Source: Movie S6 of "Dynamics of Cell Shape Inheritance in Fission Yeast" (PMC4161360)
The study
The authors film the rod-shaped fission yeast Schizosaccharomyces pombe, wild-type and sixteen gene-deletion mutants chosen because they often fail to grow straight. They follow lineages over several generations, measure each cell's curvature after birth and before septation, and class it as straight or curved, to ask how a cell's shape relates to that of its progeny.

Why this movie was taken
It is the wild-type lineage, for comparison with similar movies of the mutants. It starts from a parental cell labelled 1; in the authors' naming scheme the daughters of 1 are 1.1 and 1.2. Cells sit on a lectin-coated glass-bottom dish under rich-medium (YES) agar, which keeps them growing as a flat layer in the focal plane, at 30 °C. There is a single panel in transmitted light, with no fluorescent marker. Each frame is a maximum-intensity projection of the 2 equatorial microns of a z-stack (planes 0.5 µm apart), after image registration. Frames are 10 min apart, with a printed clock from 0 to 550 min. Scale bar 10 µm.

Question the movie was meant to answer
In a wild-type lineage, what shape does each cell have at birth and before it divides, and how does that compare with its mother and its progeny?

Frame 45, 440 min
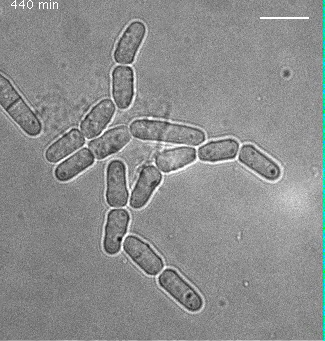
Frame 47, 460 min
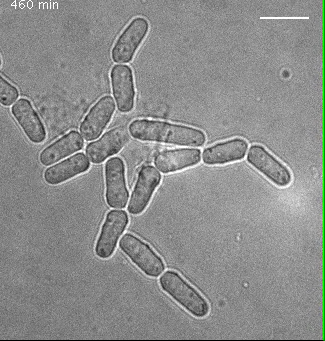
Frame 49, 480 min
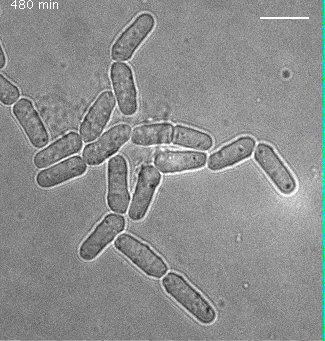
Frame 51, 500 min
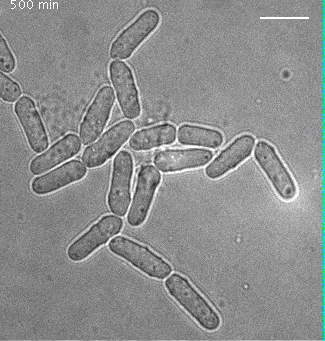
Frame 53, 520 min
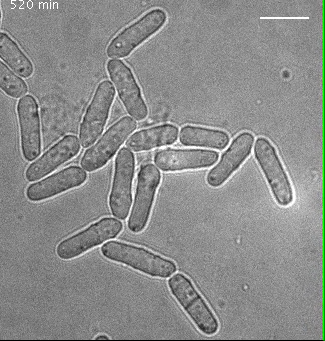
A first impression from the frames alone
Neighbouring cousins appear to grow from opposite ends: one only from her old end for the whole cycle, the other mainly from her new end. Both cells carry shape landmarks set at birth (about 420 min). The club-headed cell keeps a rounded head at her new end, with a dark mark at its neck. From 450 to 550 min the head-to-neck distance stays near 4 µm by eye. The part from the neck to the opposite, old end lengthens from roughly 5 to 10 µm, so nearly all growth seems to be at the old end, right up to septation. The cousin has a shoulder close to her new end. Wall beyond that shoulder lengthens from about 2 to about 5 µm, with less gain at the other end, so her new end clearly grows. Wild-type cells are normally expected to start new-end growth during G2. A wild-type cell apparently completing a cycle without it, next to a cousin that did start it, is unexpected. The notes said new-end growth could not be judged. One inferred cause is that the pale neighbour presses on the club-headed cell's new end. Both cells septate within about 10 min of each other, so the growth pattern did not obviously change timing.

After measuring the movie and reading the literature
One yeast cell grew almost entirely from one end
One normal fission yeast cell made about nine tenths of its growth at the end inherited from its mother, but the cousin said to grow mainly from the opposite end also grew mostly from its inherited end, as did all seven cells measured.

A fission yeast cell is born with an old end inherited from its mother and a new end made by the septum. It normally starts growing at the old end and adds growth at the new end later. The first reader proposed that two wild-type cousins grow from opposite ends: one only from the old end, the other mainly from the new end.

What could not be tested comes first. There is no second wild-type movie, the tea4Δ control fit failed, and there are no wall labels, so any cause is untested.

I straightened the cells and measured each pole against inherited bends in the wall. The first half of the claim largely holds. In the club-headed cell the old end gained about 4.9 µm and the new end about 0.4 µm between 440 and 550 min; up to 490 min the new end gained nothing measurable. One thing goes against 'the whole cycle': in the last hour the neck method shows 1.1 µm/h at the new end, although contour alignment shows less. Late, weak new-end growth is likely.

The second half fails. The rod-shaped cousin gained about 3.8 µm at her old end and 1.6 µm at her new end. Part of the reader's impression came from the flat septum rounding up just after separation.

I measured five more cells the same way. The old end gained more in seven of seven. New-end gains ran from 0.3 to 2.6 µm, with the club-headed cell and her pale sister lowest. A published study of wild-type cells gives averages of about 4 and 2 µm for old and new ends and says that some new ends do not grow. Another says that nearly all wild-type cells start new-end growth before septation, so a very late or failed start is uncommon but not new.

The suggested cause, a neighbour pressing on the new end, is not supported. The rod and her sister touch at their new ends and both grow there, as does cell A. Still, the two lowest cells are sisters touching at one debris-covered site; with one pair, chance cannot be excluded. Nor does the old end regularly make up the difference: the rod's sister grew as much at her old end as the club-headed cell and still added 1 µm at the new end. Tilt could hide perhaps half a micrometre, but not 2 µm, given normal length at septation.

The source paper describes the general pattern but does not measure these cells; its curvature plot omits this branch.

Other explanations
1) Contact with, or substrate under, the neighbour holds back new-end growth (about 0.12). For: club and pale sister abut at their new ends, over debris, and have the two smallest gains. Against: rod and S abut at their new ends and gain 1.6 and 1.0 µm; A gains 2.6 with its new end against B. Contact alone is not sufficient in 4 of 6 abutting new ends. Pressure not measured.

2) Tilt hides new-end growth (about 0.08). For: pale head interior, pale sister out of plane. Against: projected length at septation about 14.6 µm, against 15.0 in the rod and a wild-type mean near 14 (Fig. 1F). About 0.5 µm hidden is not excluded.

3) Landmark drift. The dark neck mark moves and was not used. The wall neck fits with rms up to 0.28 px, but the two methods disagree on the last hour (a check against 12).

4) Cousins growing from opposite ends: rejected; the rod's old end gained more in all 60 jittered runs at each of three intervals.

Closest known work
NEAREST: PMC8221806 (opened). Same: wild-type new ends grow more slowly than old ends or not at all, means about 4 and 2 µm; one-ended wild-type cells are recognised in bright field by birth-scar position and end shape. Differs: population study of density. Left as new: only this individual example and the two low sisters.

PMC13741952 (opened): old ends keep a higher rate even in bipolar growth; cites Taheraly 2020 (not opened) that wild-type old-end rate rises as take-off is delayed.

PMC3475658 (opened): nearly all wild-type cells take off before septation, 75 min on average; fic1Δ daughters often fail. Makes a complete wild-type failure uncommon.

PMC4737401 (opened): wild-type take-off on average 25 min after division, so timing differs widely between studies.

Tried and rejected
Dark neck mark as landmark: it moves. Maximum-width landmark for the rod: biased by septum rounding in frames 43-45; replaced by the waist-to-shoulder flank. Right wall of the club cell: obscured by debris. Rod poles in frames 43 and 54: misdetected in a check, corrected later. tea4Δ as positive control: edge detection failed. Pale cell at frames 48-49: mis-registered; at frame 51 only 75% of jittered runs put old above new. Compensation between ends as a general rule: contradicted by S. No paper on contact inhibition of tip growth was found in three searches.

